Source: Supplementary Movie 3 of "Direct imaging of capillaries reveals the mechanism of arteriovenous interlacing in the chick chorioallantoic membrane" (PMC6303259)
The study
The authors film the chorioallantoic membrane (CAM), a thin extraembryonic membrane, of living chicken embryos grown shell-less in a plastic cup, and ask how its arteries and veins come to be arranged as they are.

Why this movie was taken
It shows the blood flow itself in a day 8 CAM, at magnification 4X. There is no dye, fluorescence or other label: red blood cells absorb light, look dark and act as natural tracers of the vessels. The frames are registered (realigned) to remove tissue movement. Labels A and V mark arteries and veins. The movie ends on a still that is not live footage: it is an image computed from a stack of frames, with the gray scale inverted so that vessels look bright. Single view; no clock or scale bar is visible in the two frames supplied. The study's cameras ran at 15 or 42 Hz, but the rate for this movie is not stated.

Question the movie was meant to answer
What paths does the blood take through the capillary bed between the labelled arteries and veins, and does the bed look the same everywhere?

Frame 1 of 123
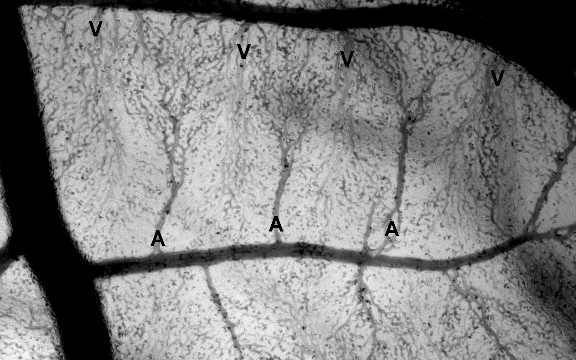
The chick CAM is the embryo's respiratory organ. The embryonic heart pumps oxygen-poor blood out through allantoic arteries, the blood takes up oxygen in a flat capillary plexus just beneath the outer epithelium, and veins carry it back. Because haemoglobin in the nucleated red cells absorbs light, a vessel shows up according to how much blood it holds, and single cells can act as tracers. The experiment asks which paths those cells take from artery to vein, and whether the plexus is equally perfused throughout.

At day 8 the vascular tree is already hierarchical and interlaced. A feeding artery gives off three labelled arterioles that run as nearly unbranched stems, then splay into fine tufts close to the large opposite vessel, presumably the collecting vein. The labelled venous tributaries lie between these arterioles, converging on that vessel and reaching back toward the artery, so supply and drainage alternate.

The bed already looks uneven. Dark, connected capillary paths crowd around the arteriolar tips, whereas beside the arteriolar stems there are mostly scattered specks, probably individual red cells in capillaries whose walls are invisible. Those pale zones could therefore be thinly filled with cells rather than lacking capillaries. One still frame shows neither flow direction nor speed, which the coming frames must supply.

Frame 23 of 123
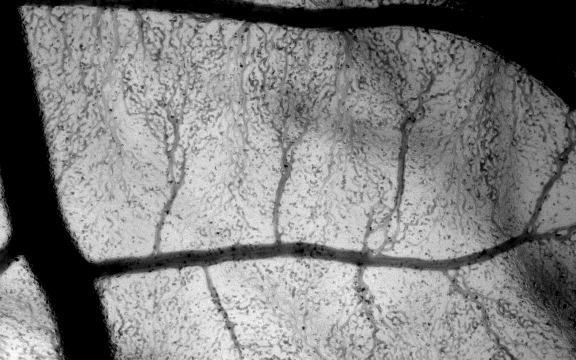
The bed is carrying flowing blood through a fixed set of channels. The arterioles, their terminal tufts and the venous tributaries keep their courses, while the short dark trains of red cells within the capillaries are rearranged, because each segment is refilled almost completely within about two frames.

From frame to frame the trains shift by roughly a cell length, which shows their direction. Cells move away from the first arteriole's tuft and, in the pale zones, sideways away from the stems and toward the large opposite vessel. That vessel therefore behaves as the collecting vein.

This supports the idea that the pale zones contain capillaries: sparse cells are passing through a mesh that is seldom full. Cell cover is still about two to three times higher around the arteriolar tips than beside the first two stems, so the unevenness belongs to the bed and not to one instant. The tips probably feed the plexus most heavily, yet some cells also leave along the stems.

Not every speck is travelling. Roughly a quarter of the compact specks in the pale zones stay put, as does a dark dot at the middle arteriole's bend; they may be lodged cells or surface particles.

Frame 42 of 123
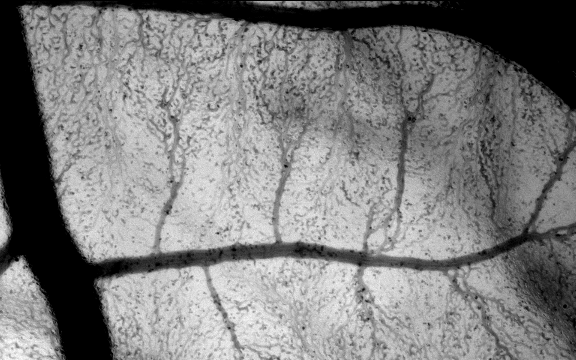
Perfusion holds a steady pattern: the plumbing is unchanged while its red-cell content keeps turning over. Trains of cells still crowd the capillaries around the arteriolar tips, and different scattered cells drift through the pale zones beside the stems, moving outward on both sides of each stem. The unevenness has now outlasted many complete refillings of the capillaries, so it probably reflects how the bed is connected.

Blood collects differently. The venous tributaries between the arterioles look smooth and grey, whereas the tip capillaries look granular. Cell patterns shift somewhat farther per frame along the tributaries than around the tips, always toward the large vein, so converging flow probably blurs the cells within one exposure.

Not all paths start at a distal tip. Near the feeding artery's fork, a thin channel connects with a long, cell-rich capillary tract. Cells in the tract travel away from the fork, so the channel is a short arterial inlet, although flow in its first stretch is too indistinct to follow. The third arteriole's base keeps small loops around tissue islands, perhaps remnants of capillary mesh being remodelled into an arteriole.

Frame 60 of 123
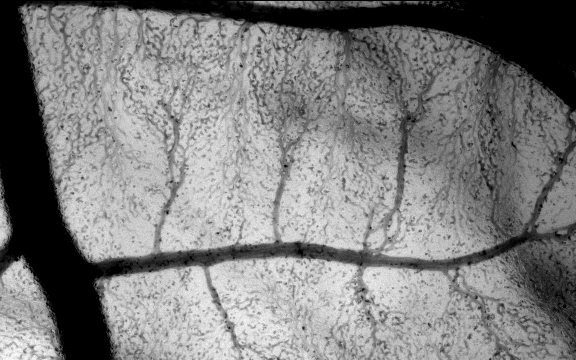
The capillary bed keeps distributing blood over the same routes, and nothing in its wiring has visibly changed. Fresh arrangements of red cells occupy the mesh, yet crowding still peaks around the arteriolar tips. The strips beside the stems and along the feeding artery stay cell-poor, so the uneven supply is a lasting property of this bed.

The drainage now shows farther upstream. Between the third arteriole and the cell-rich tract near the fork, fine grey threads run side by side, and the cells in them move toward the large vein. They are therefore venous roots, collecting from the thinly filled mesh on both sides. Their smoothness varies from frame to frame, so it probably reflects cell speed at that moment more than a lasting venous trait, which tempers the contrast with granular tip capillaries.

The tract beside the fork keeps streaming away from the feeding artery, so the fork acts as a lasting short inlet and not a momentary leak. The loops at the third arteriole's base also persist, but so brief a recording cannot test whether they are being remodelled.

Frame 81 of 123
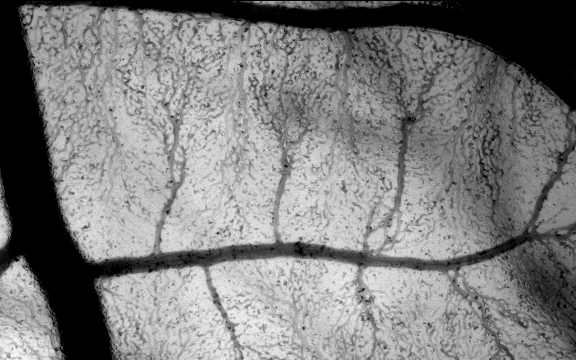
The bed keeps its wiring while the heartbeat probably drives red cells through it in surges. Cells now draw out into smooth streaks along many fine paths, as expected when they move far within one exposure. Such streaking waxes and wanes regularly, about every three frames, rather than building up. The streaks make continuous routes visible in the pale ground between the third arteriole and the fork, curving from near the feeding artery toward the venous roots, and the cells run along them in that direction. Pale zones are thus perfused by sparse cells, not empty of capillaries.

The thin channel from the fork opens into a braided mesh of dark loops, flanked by smoother, paler threads. It was described earlier as a long tract, but it now looks more like a small arteriolar tuft beside its drainage: cells enter its loops from the fork side and the flanking threads run on toward the large vein. Which loops hold cells changes from moment to moment, probably because red cells divide unevenly at capillary branch points, but the mesh as a whole is no fuller than before.

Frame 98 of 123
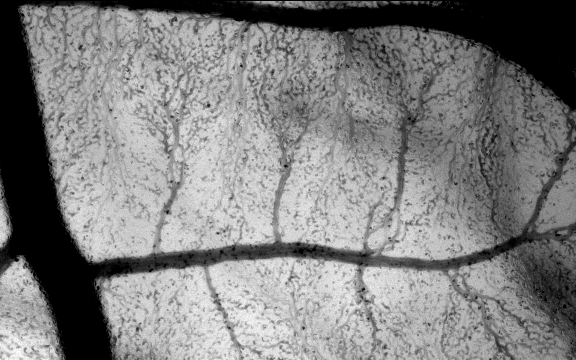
The bed remains in the same steady state: its wiring is unchanged and cells are still densest around the arteriolar tips, so the uneven supply has persisted while individual segments filled and emptied.

The third arteriole's base is a second place where blood enters the pale zone. From its looped roots, a slender path runs obliquely toward the venous threads beside the braided mesh. Red cells join into a nearly continuous line along it at some moments and break into separate short trains at others, as now. The trains move outward, from the arteriole's base toward the venous threads, by roughly a cell length per frame. Some blood therefore bypasses the distal tuft and takes a short route to the drainage. The path is probably an existing capillary receiving few cells, perhaps because plasma is preferentially skimmed into slow side branches; in model capillary networks the branch with less flow usually receives fewer red cells (PMC6941945).

The braided mesh near the fork varies in how many of its loops are filled, but it neither gains nor loses cells overall.

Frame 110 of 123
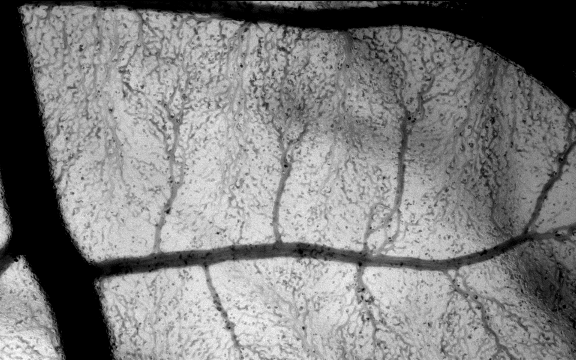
The bed remains in its steady state, with new cells passing through the same channels. Around the first labelled arteriole, the stem divides below its tuft into two limbs that enclose tissue islands and rejoin, so blood can take either limb; cells can be followed toward the tuft only in the limb nearer the second arteriole. Like the loops at the third arteriole's base, this could be a remnant of mesh becoming an arteriole, though nothing remodels here.

One side branch of this tuft carries crowded cell trains outward, almost to the neighbouring venous tributary, leaving little capillary bed between supply and drainage. Below it, faint threads cross the pale wedge from the stem toward that tributary, and the few cells in them also move away from the stem. One such thread joins the stem itself, well below the tuft. Supply thus leaves at several levels along the arteriole, by paths that differ in length and cell content, and the tuft delivers the denser stream. The side branch alternates between broken trains and nearly continuous filling, which probably reflects momentary supply rather than growth.

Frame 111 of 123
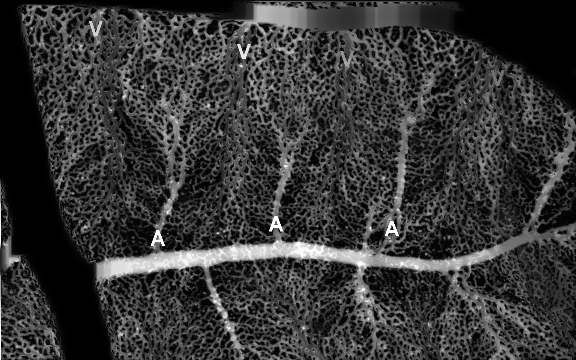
The capillary plexus is a nearly continuous mesh from the arterioles to the venous tributaries. The vessels have not changed: live flow gives way to a computed still that records where red cells passed at any moment, so segments that filled at different times appear together. This largely settles the pale zones, where sparse, intermittent cells were tracing perfused capillaries. The faint threads seen beside the first arteriole were the momentarily filled members of a denser, fine mesh.

The bed is nonetheless uneven. Robust, closed loops surround the arteriolar tufts and fill the distal bed near the large vein, covering about two thirds of the area, against under half between the lower stems and as little as a fifth in the barest patch beside the feeding artery. The labelled venous strips contain dimmer, elongated strands running toward the large vein. Beside the stem bases the mesh is broken: capillaries there may have been lost, or too few cells passed to reveal them. Higher up, fine capillaries abut the second and third stems on both sides. That fits the outward drift of cells beside the stems in the live frames, so the stems are not sealed pipes, although the tufts feed a richer mesh.

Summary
The day 8 CAM takes up oxygen by passing the embryo's blood through a thin capillary mesh. A feeding artery supplies three labelled arterioles, and venous tributaries lying between them drain toward the large opposite vein. There is no clock, so times are frame numbers. The opening labelled image is held for frames 1–13, live flow runs from 14 to 110, and the computed still begins at 111.

Throughout the live part the wiring stayed fixed while red-cell trains were replaced within about two frames. Comparing successive frames resolves flow direction over most of the bed: cells diverge from each arteriole, along its stem as well as at its tuft, move sideways through the mesh and turn into the venous strips, which run to the large vein. On the far side of the feeding artery the flow runs the other way, also away from it. Streaking of the cells waxed and waned about every three frames, probably with the heartbeat, but the rate cannot be given. Cells stayed crowded around the tips and sparse beside the stems and feeding artery. The still then revealed mesh in much of the pale ground. No vessel visibly grew or regressed.

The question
The movie answers most of it. The bed does not look the same everywhere. In the live frames cell cover around the tips is about two to three times that beside the first two stems. In the still (frame 111) visible mesh covers about two thirds of the distal bed and tufts, under half of the ground between the lower stems, and as little as a fifth beside the feeding artery.

The main path is artery, arteriole, tuft, sideways across the mesh, venous strands, large vein. Shorter paths run in parallel: cells leave beside the stems, along an oblique capillary from the third arteriole's base, and through a small tuft fed near the fork. Their share of the flow is only roughly known, because flow inside the dark stems and feeding artery is barely resolved. The still cannot distinguish missing capillaries from cell-free ones.

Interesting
First, arterioles are mostly single stems, whereas venous tributaries are bundles of thin, roughly parallel strands (frames 81, 111). Veins may consolidate later. The authors' 12 h record of this same field (Supplementary Movie 4) supports that: two neighbouring venous bundles become fewer, straighter trunks. Other CAM recordings describe parallel capillaries fusing into vessels as the islands between them disappear (PMC8669669). Measuring flow in each strand would test whether the busiest one wins.

Second, venous strands look paler than arterioles (frames 42, 98). Cell patterns shift somewhat farther per frame there than at the tips, so motion blur probably contributes. CAM veins also carry the oxygenated blood (PMC8669669), so haemoglobin absorption could add to it, as could calibre or cell number. Imaging at an isosbestic and an oxygen-sensitive wavelength, with faster exposures, would separate these.

Third, the third arteriole's base divides into loops around tissue islands, and the first arteriole's stem has paired limbs (frames 81, 98). Nothing remodels here, but in the 12 h record the third arteriole's loops resolve into two simple limbs, as expected of mesh remnants becoming arterioles. Whether the limb with the weaker flow is the one lost is untested; tracking flow in each limb over those hours would show it.

